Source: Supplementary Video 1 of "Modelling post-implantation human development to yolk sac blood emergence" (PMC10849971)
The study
The authors mix two kinds of human induced pluripotent stem (hiPS) cells on a flat, Matrigel-coated dish. One kind, iGATA6, carries a doxycycline-inducible GATA6 transgene (a transcription factor for extra-embryonic endoderm fate); the other is wild type (WT), without that transgene. They follow what the mixed culture does after induction.

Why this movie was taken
It is part of the basic description of the culture after doxycycline in mTeSR-1 medium. Live phase-contrast images are overlaid with fluorescence. Green is EGFP, the reporter made together with GATA6 in induced iGATA6 cells, at levels that differ between cells; red marks WT cells (probably the mKate reporter). The diffuse green between cells in the first frame is not explained. Single field, 1.75 x 1.29 mm; scale bar 400 µm. The printed clock runs from 0 to 3 days; day 0 is probably the start of induction. The frame interval and this movie's seeding ratio are not stated.

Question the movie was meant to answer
How do the positions, numbers and arrangement of the iGATA6 and WT cells change, if at all, over the first three days?

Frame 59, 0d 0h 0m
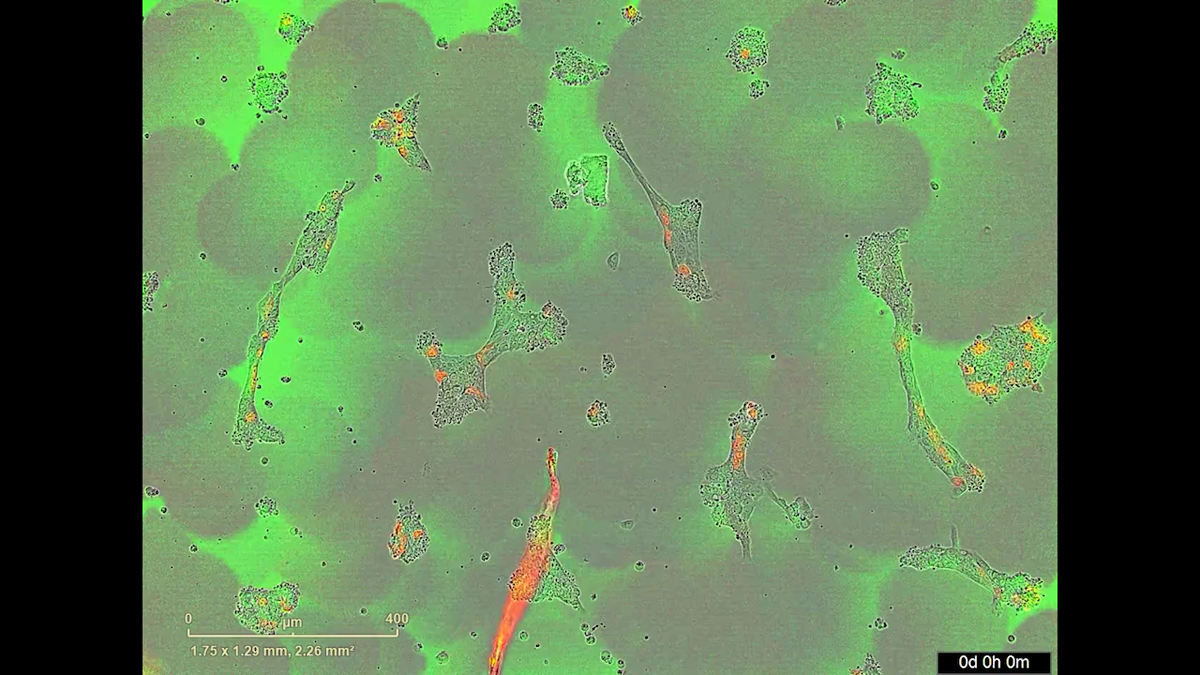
Human iPS cells survive and divide best in contact with one another: E-cadherin junctions and actomyosin tension hold them in compact epithelial colonies, while integrins grip the Matrigel. This culture mixes two such populations that should start out alike as pluripotent cells. Doxycycline will make only the iGATA6 cells produce GATA6, which in human ES cells lowers pluripotency genes and raises extra-embryonic endoderm genes (PMC4495396), in doses that vary from cell to cell. The experiment asks whether that imposed difference in fate changes how the two populations grow and arrange themselves, with WT cells free to respond to their induced neighbours.

At the start, the cells occupy small, separate islands and stretched multicellular strands, leaving most of the matrix bare. The strands are probably held taut between adhesive ends. WT cells, marked by their reporter, lie singly or in small groups within colonies of mostly unmarked cells, presumably iGATA6 cells not yet visibly induced, so the populations already share colonies without an obvious common pattern. Rounded bodies fringing many islands are probably loosely attached or dying cells. A diffuse haze in the EGFP channel fills cell-free areas, so it is background rather than GATA6 induction; the intensely bright, smooth spindle may be a fluorescent fibre rather than WT cells.

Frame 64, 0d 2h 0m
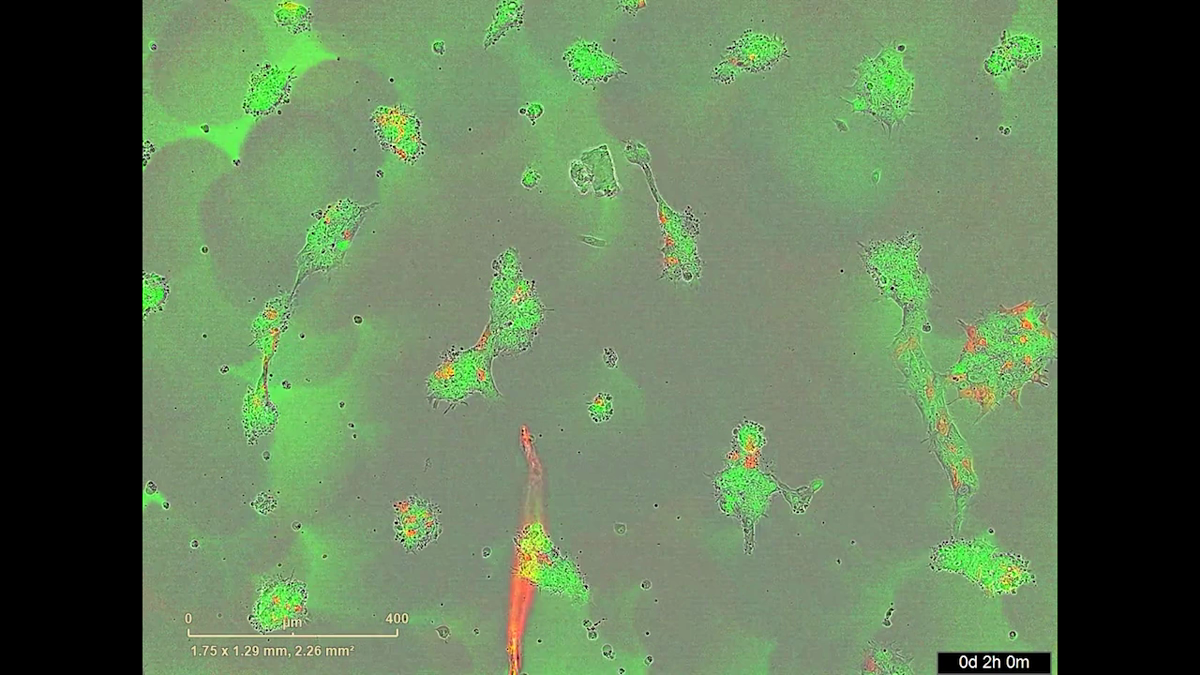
The iGATA6 cells appear to be switching on the transgene: over two hours, EGFP rises inside nearly every colony, becoming clear in the later part of the interval. Doxycycline would let the transactivator drive transcription, and the lag fits the time needed to make and fold EGFP. The signal follows colony outlines while the haze between them fades, so it probably reports real induction, although changing background or display scaling may exaggerate it. The long strand beside the large colony stays dimmer than its neighbours.

The colonies are also remodelling. Forked and elongated ones pull into rounder masses, and one strand draws into beads joined by thin bridges, as expected if actomyosin contraction outpulls matrix adhesion. Others extend spiky protrusions, probably gripping the Matrigel. This begins before strong EGFP, so GATA6 need not drive it. WT cells remain interspersed, without clear sorting. The bright spindle swings off its colony within half an hour and lies over it again by 2h, as a loose fibre would, so the mixed signal there is overlap.

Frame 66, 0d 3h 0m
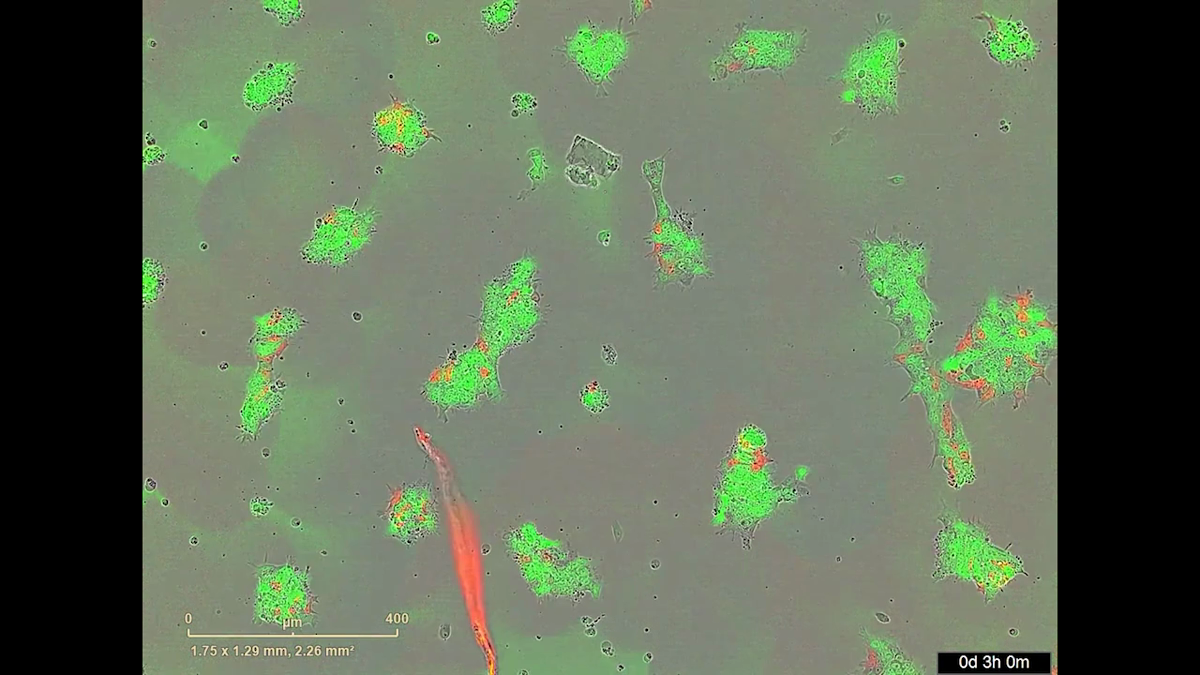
The iGATA6 cells keep building up transgene product. EGFP strengthens within colonies as the haze between them fades further, and the long strand, dim an hour ago, now fills in, so it was probably late rather than unresponsive. Brighter patches within some colonies may be the first sign of unequal GATA6 dose, though changing display contrast could contribute.

Colonies meanwhile complete much of their early contraction. The thin bridge between the upper colony and its beaded neighbours parts within half an hour, and the beads below draw together. The long strand loses its tether to the colony beneath it, and the cross-shaped colony pulls in its arms. Yet many edges grow spiky and one small cluster flattens, suggesting that adhesion to Matrigel is strengthening alongside cortical tension.

WT cells stay scattered among iGATA6 cells, so sorting has not begun visibly. Once the fibre drifts off its colony, the apparent double signal there largely disappears: it was mostly overlap, not cells carrying both reporters.

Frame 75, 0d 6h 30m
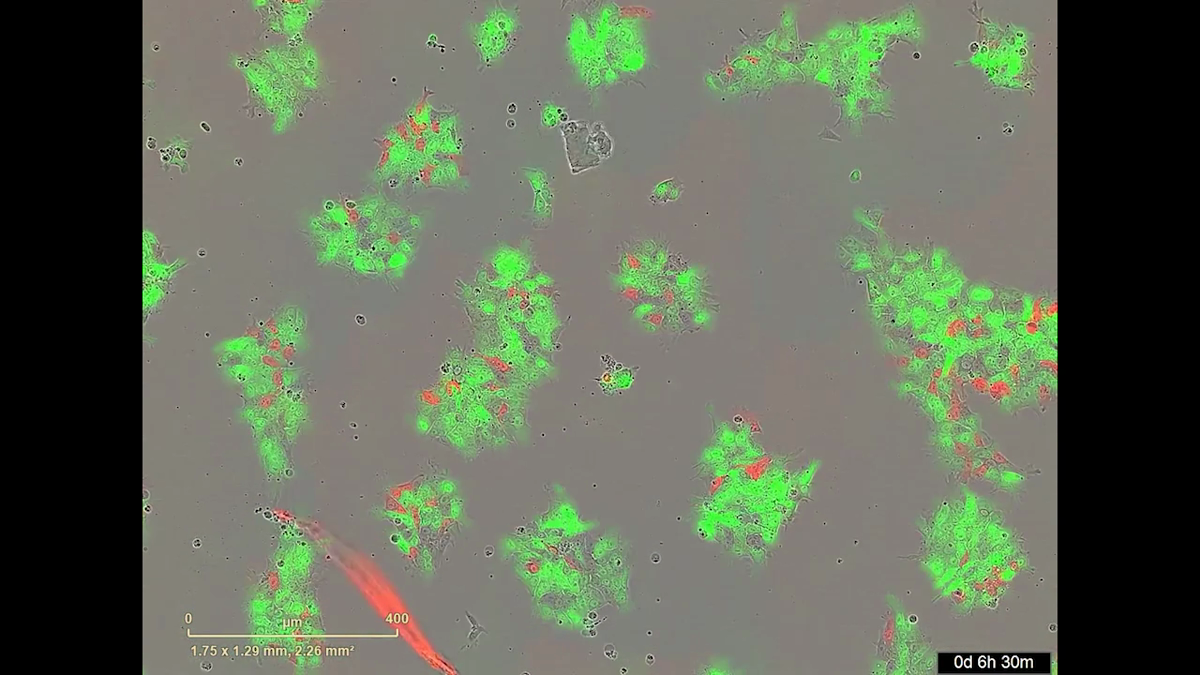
The colonies switch from contracting to spreading: adhesion and protrusion now outpull the cortical tension that rounded them up. Most cover clearly more matrix, and single cells become distinguishable as they flatten. Three and a half hours is too short for division to explain this, since hiPS cells typically take most of a day to double. The earlier contraction was therefore transient, perhaps a response to handling or medium change. One late retraction occurs: the stalked central colony loses its stalk by 4 h, then spreads.

Spreading also brings neighbours into contact. The long strand joins the large colony beside it, and two upper colonies bridge by 5 h, probably by forming new cadherin junctions.

Flattening exposes unequal EGFP among iGATA6 cells, strengthening the case for variable transgene dose. WT cells now lie beside iGATA6 cells with little signal overlap, so much of the earlier mixed signal was probably stacking. They remain scattered singly or in small groups, without clear sorting; fusion has mixed colonies, not segregated lineages.

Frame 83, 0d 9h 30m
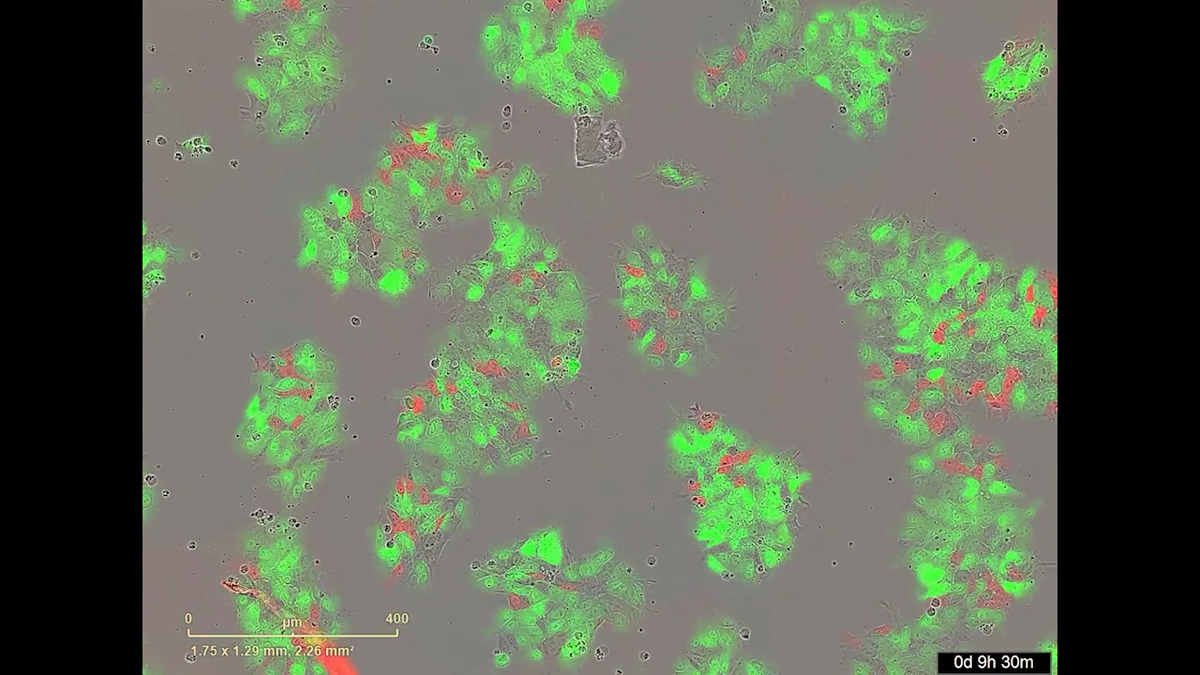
The islands are now becoming a connected sheet as spreading colonies meet and keep their contacts, probably through cadherin junctions. The two upper-left colonies join by about 8 h, the large colony links with its lower neighbour soon after, and the central colony takes in a small cluster near 9 h before meeting the small colony below. That cluster shifts towards the central colony while the colony's edge advances, so whole-cluster migration probably contributes alongside spreading. Tension still matters: one bright colony loses a pointed arm and rounds up.

Many iGATA6 cells look dimmer as they flatten, while scattered neighbours stay intensely bright. Thinner cells would give less EGFP per area, so this need not mean lower expression, but the sharpening contrast supports unequal transgene dose. Bright and dim cells remain intermixed.

WT cells change shape and neighbours, and several look elongated, but they stay dispersed in ones and small groups. Merging enlarges the shared tissue without visible lineage sorting, and neither population clearly gains in number.

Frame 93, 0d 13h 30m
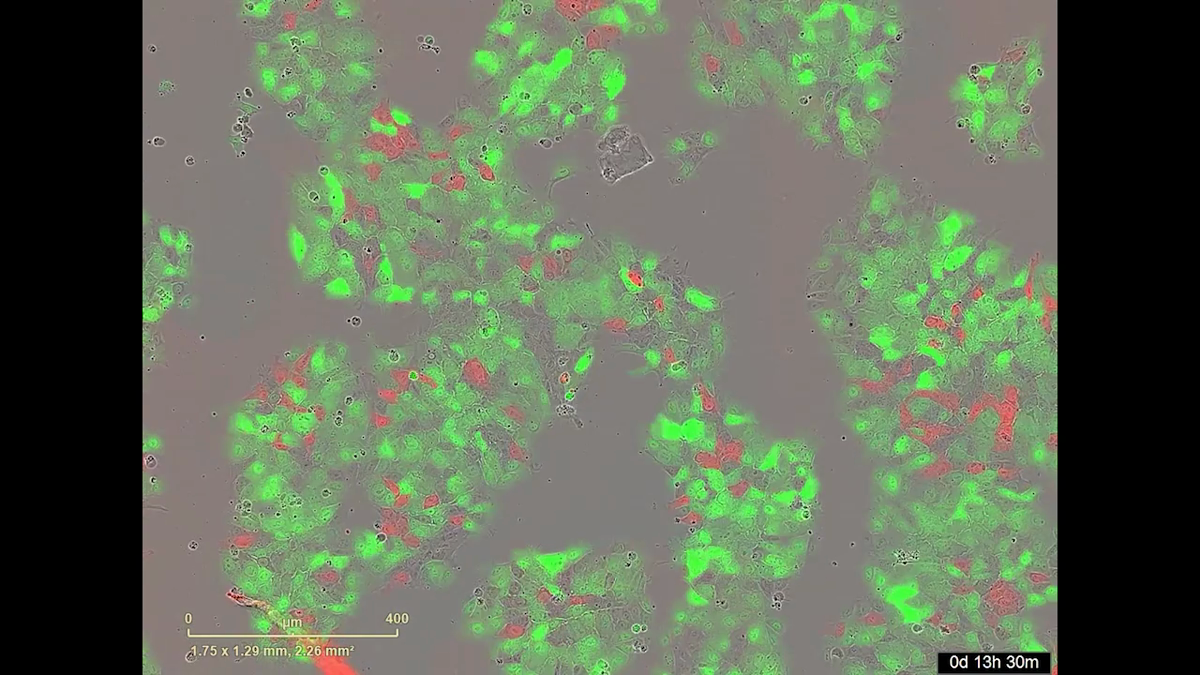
The iGATA6 and WT cells keep building one shared tissue, and more of the gaps between colonies now close. Advancing edges bring the central colony together with its small right-hand neighbour by about 11h 30m. The enlarged colony then reaches down to the bright colony, where a WT cell lies at the meeting point by 13h. Colonies on the left and lower left also join, so both cell types are probably able to form junctions across these contacts. Flattening and crawling could account for most of the added coverage; I cannot identify divisions.

The bright colony dims overall as it spreads, yet individual iGATA6 cells stay intense, again fitting thinning over unequal transgene dose.

WT cells now give a first, local hint of regrouping. In the large right-hand tissue, nearby groups link into broader patches, one curving partly around iGATA6 cells. Preferential WT–WT adhesion could do this, but so could chance contact among spreading cells. WT cells elsewhere remain scattered, so general sorting is not established.

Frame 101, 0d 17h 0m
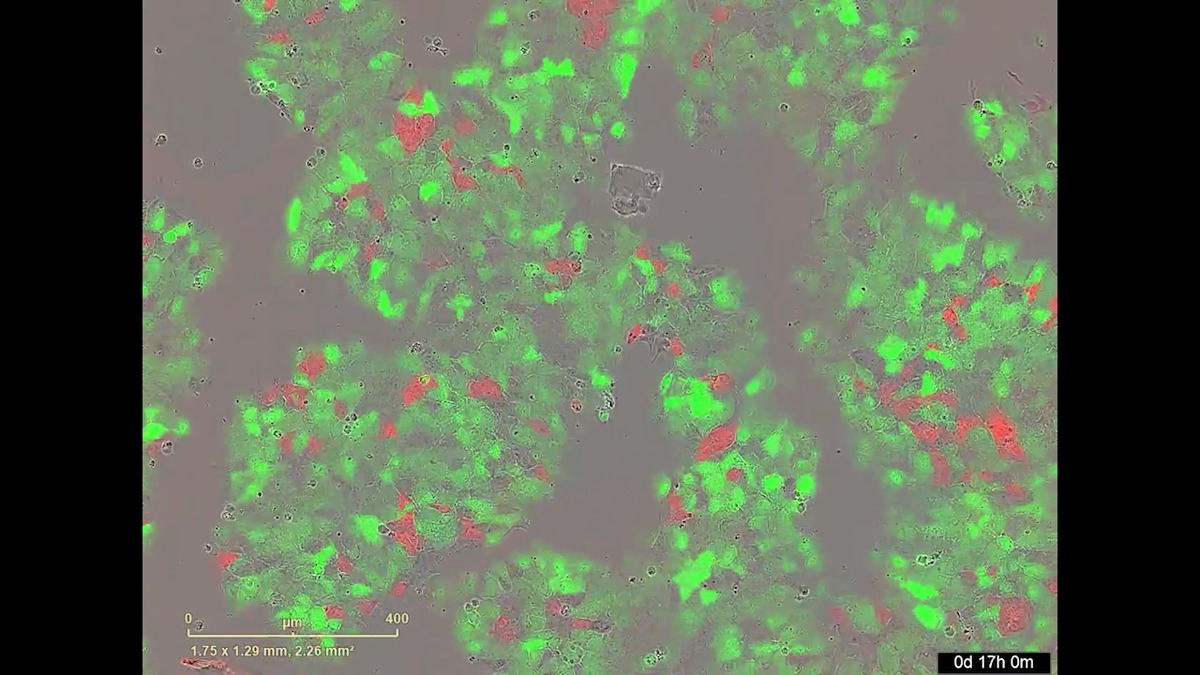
The WT cells are starting to draw together within the tissue, which strengthens the earlier hint of sorting. In the central bright colony, a loose WT group becomes a compact, smooth-edged oval by about 16h 30m. The upper-left group also rounds up, and several lower-left WT cells form tight knots. WT cells probably favour contact with one another because GATA6 is changing adhesion or cortical tension in their neighbours; in mouse embryos, GATA6-positive primitive endoderm also separates from epiblast. Division within small families or squeezing by iGATA6 cells could contribute.

Sorting remains partial. In the large right-hand tissue, the curved WT patch loses its ring-like outline and becomes branched, with a denser knot at one end, so the ring was not a stable arrangement. Other WT cells stay isolated.

The sheet meanwhile keeps closing: the two top colonies meet, and the cleft in the lower-left tissue fills. Bright and dim iGATA6 cells remain intermixed, so unequal transgene dose has not visibly separated them.

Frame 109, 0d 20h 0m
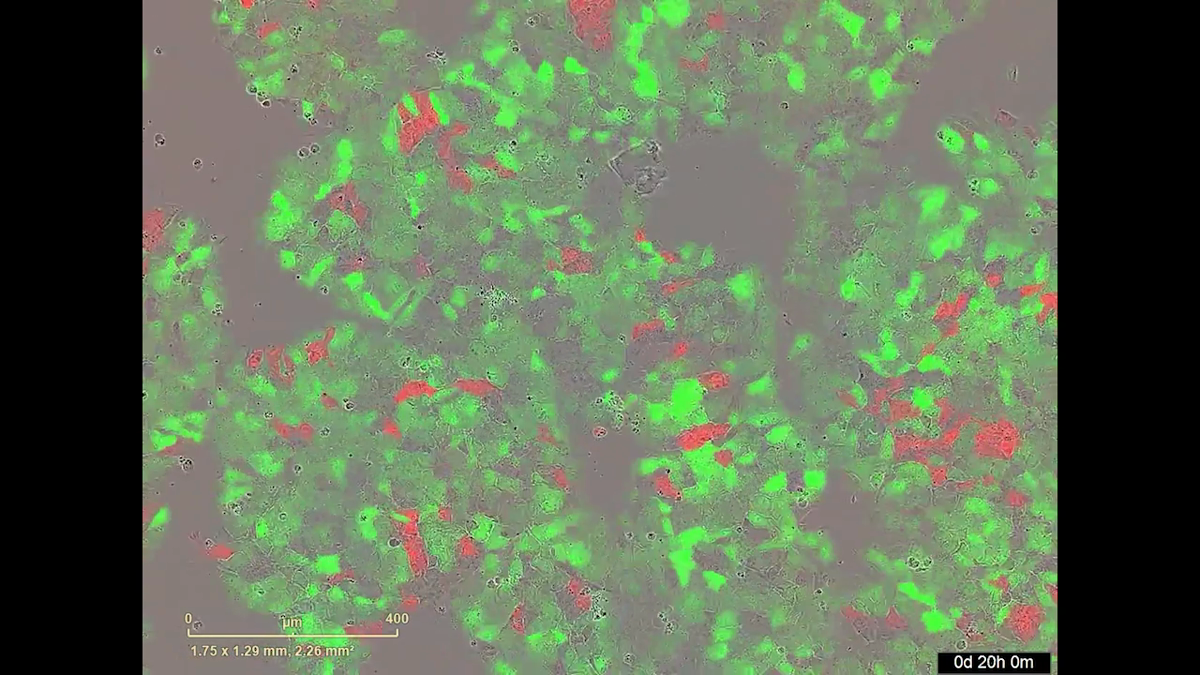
The two cell types are closing many of the larger gaps between their colonies, with crawling margins probably sealing by cadherin contact; bare matrix falls from roughly 28% to 18% of the field. By 18h the upper-left and lower-left tissues meet along a broad front. The central bright colony then connects upward as the cleft above it fills, with WT cells at its margin ending up inside tissue. The bottom colony fuses with the lower-left tissue, and cells bridge towards the large right-hand tissue, leaving shrinking pockets of bare matrix.

WT groups mostly hold together but deform as neighbours rearrange. The compact central oval stretches into a spindle, two lower-left knots become a nearly continuous arc, and the upper-left group gets fingers of strongly EGFP-positive iGATA6 cells along its edge. In the right-hand tissue, the dense knot broadens into a rounded patch, probably by merging or growth. The rounded shapes at 17h were therefore transient, and cohesion among WT cells is better supported so far than tension-driven rounding. Many WT cells remain dispersed, and intense and dim iGATA6 cells stay intermixed.

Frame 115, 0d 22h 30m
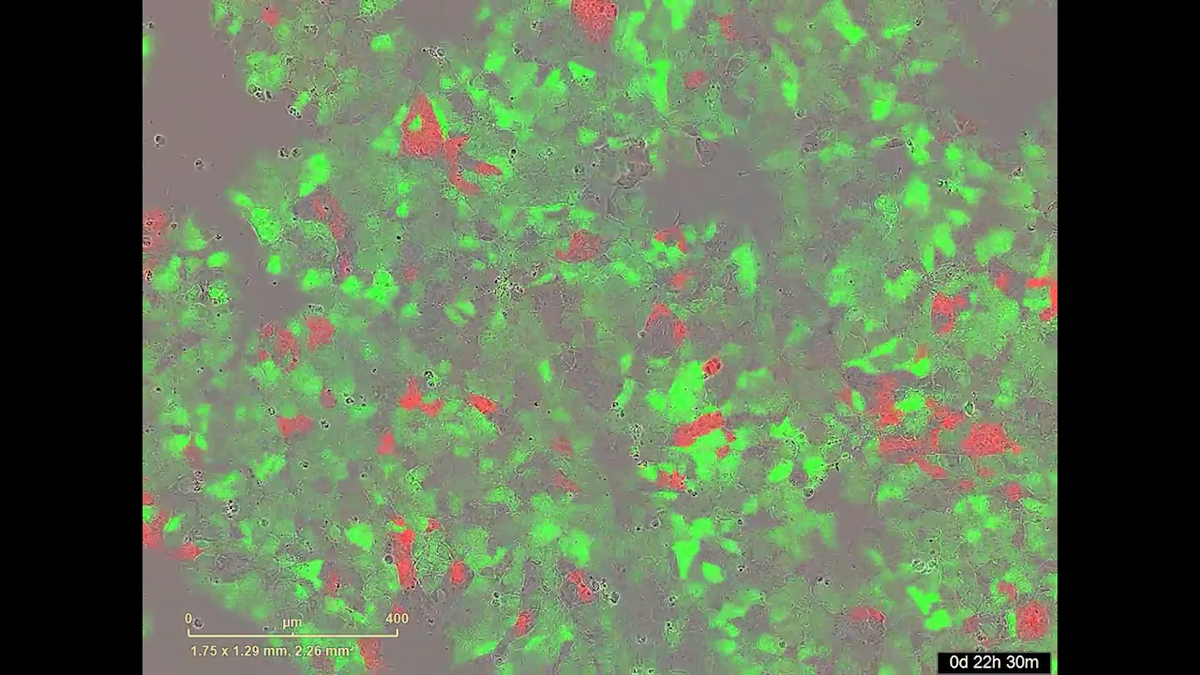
The iGATA6 and WT cells have nearly completed a shared epithelium, so rearrangement increasingly has to occur through neighbour exchange rather than by crawling into open matrix. Flattened, faintly EGFP-positive cells fill most of the channel between the central and right-hand tissues by about 21h 30m. The left-edge colony also merges with the lower-left tissue, while cells advance into the large upper gap from several sides and leave a much smaller pocket. Spreading probably still dominates, though growth may contribute over nearly a day.

WT groups persist but keep changing shape. The upper-left group tightens into a triangle around an EGFP-positive cell, and the central spindle broadens again, so cohesion does not yet exclude iGATA6 cells. The lower-left arc separates into two clumps, so it was only a passing contact. Above the spindle, one WT cell shrinks and rounds by 22h; this could be mitosis or death, and no daughters are identifiable. Many WT cells remain dispersed, leaving sorting partial.

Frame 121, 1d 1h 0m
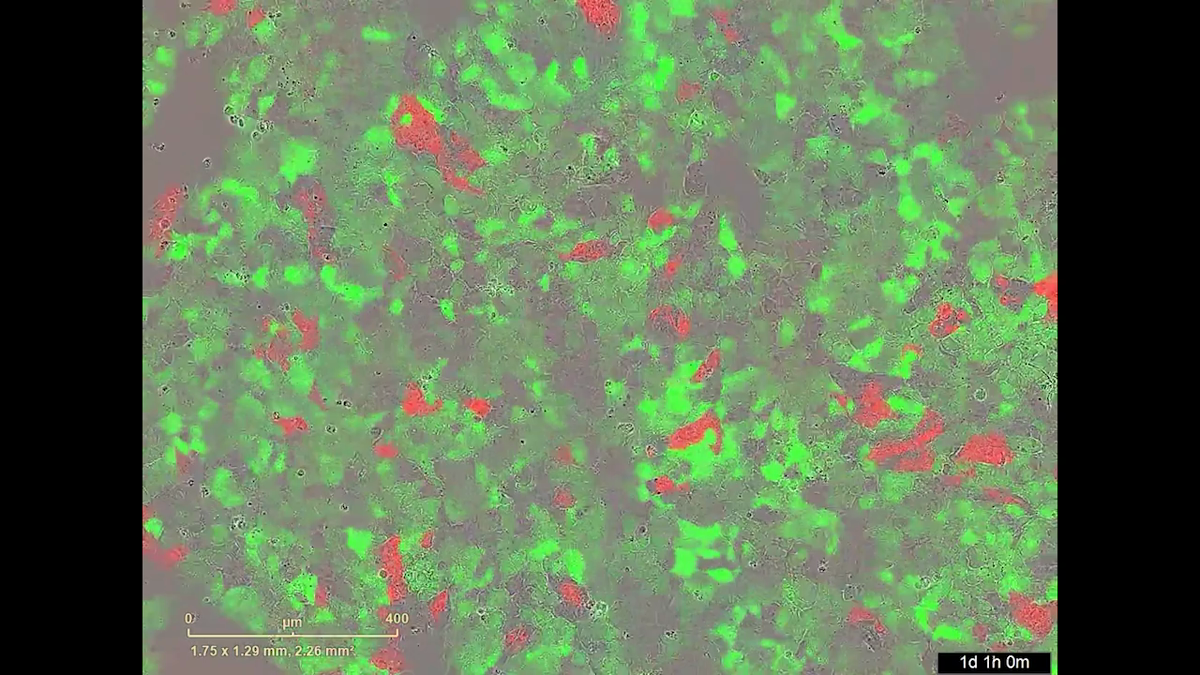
The iGATA6 cells are turning the remaining gaps into shared epithelium from both sides. The channel between the left-edge colony and the upper-left tissue narrows steadily and is largely bridged by 1d 1h, as the left-edge WT group moves inward with its neighbours. This suggests that whole margins advance while anchored to cells behind them. The upper central pocket also shrinks further, leaving bare matrix mainly at the corners.

WT cells are consolidating locally. In the right-hand tissue, the branched patch resolves into denser groups and a smooth curved band, while the upper-left triangle and its trailing arms thicken into one tapered mass. Preferential WT adhesion would explain this, though growth could contribute. Mixing persists: an EGFP-positive cell remains inside that mass, and the central group bends around bright iGATA6 cells.

The rounded WT cell above the central group spreads again after 23h and elongates, which argues against death. Mitosis or transient contraction remains possible, since I cannot resolve daughters.

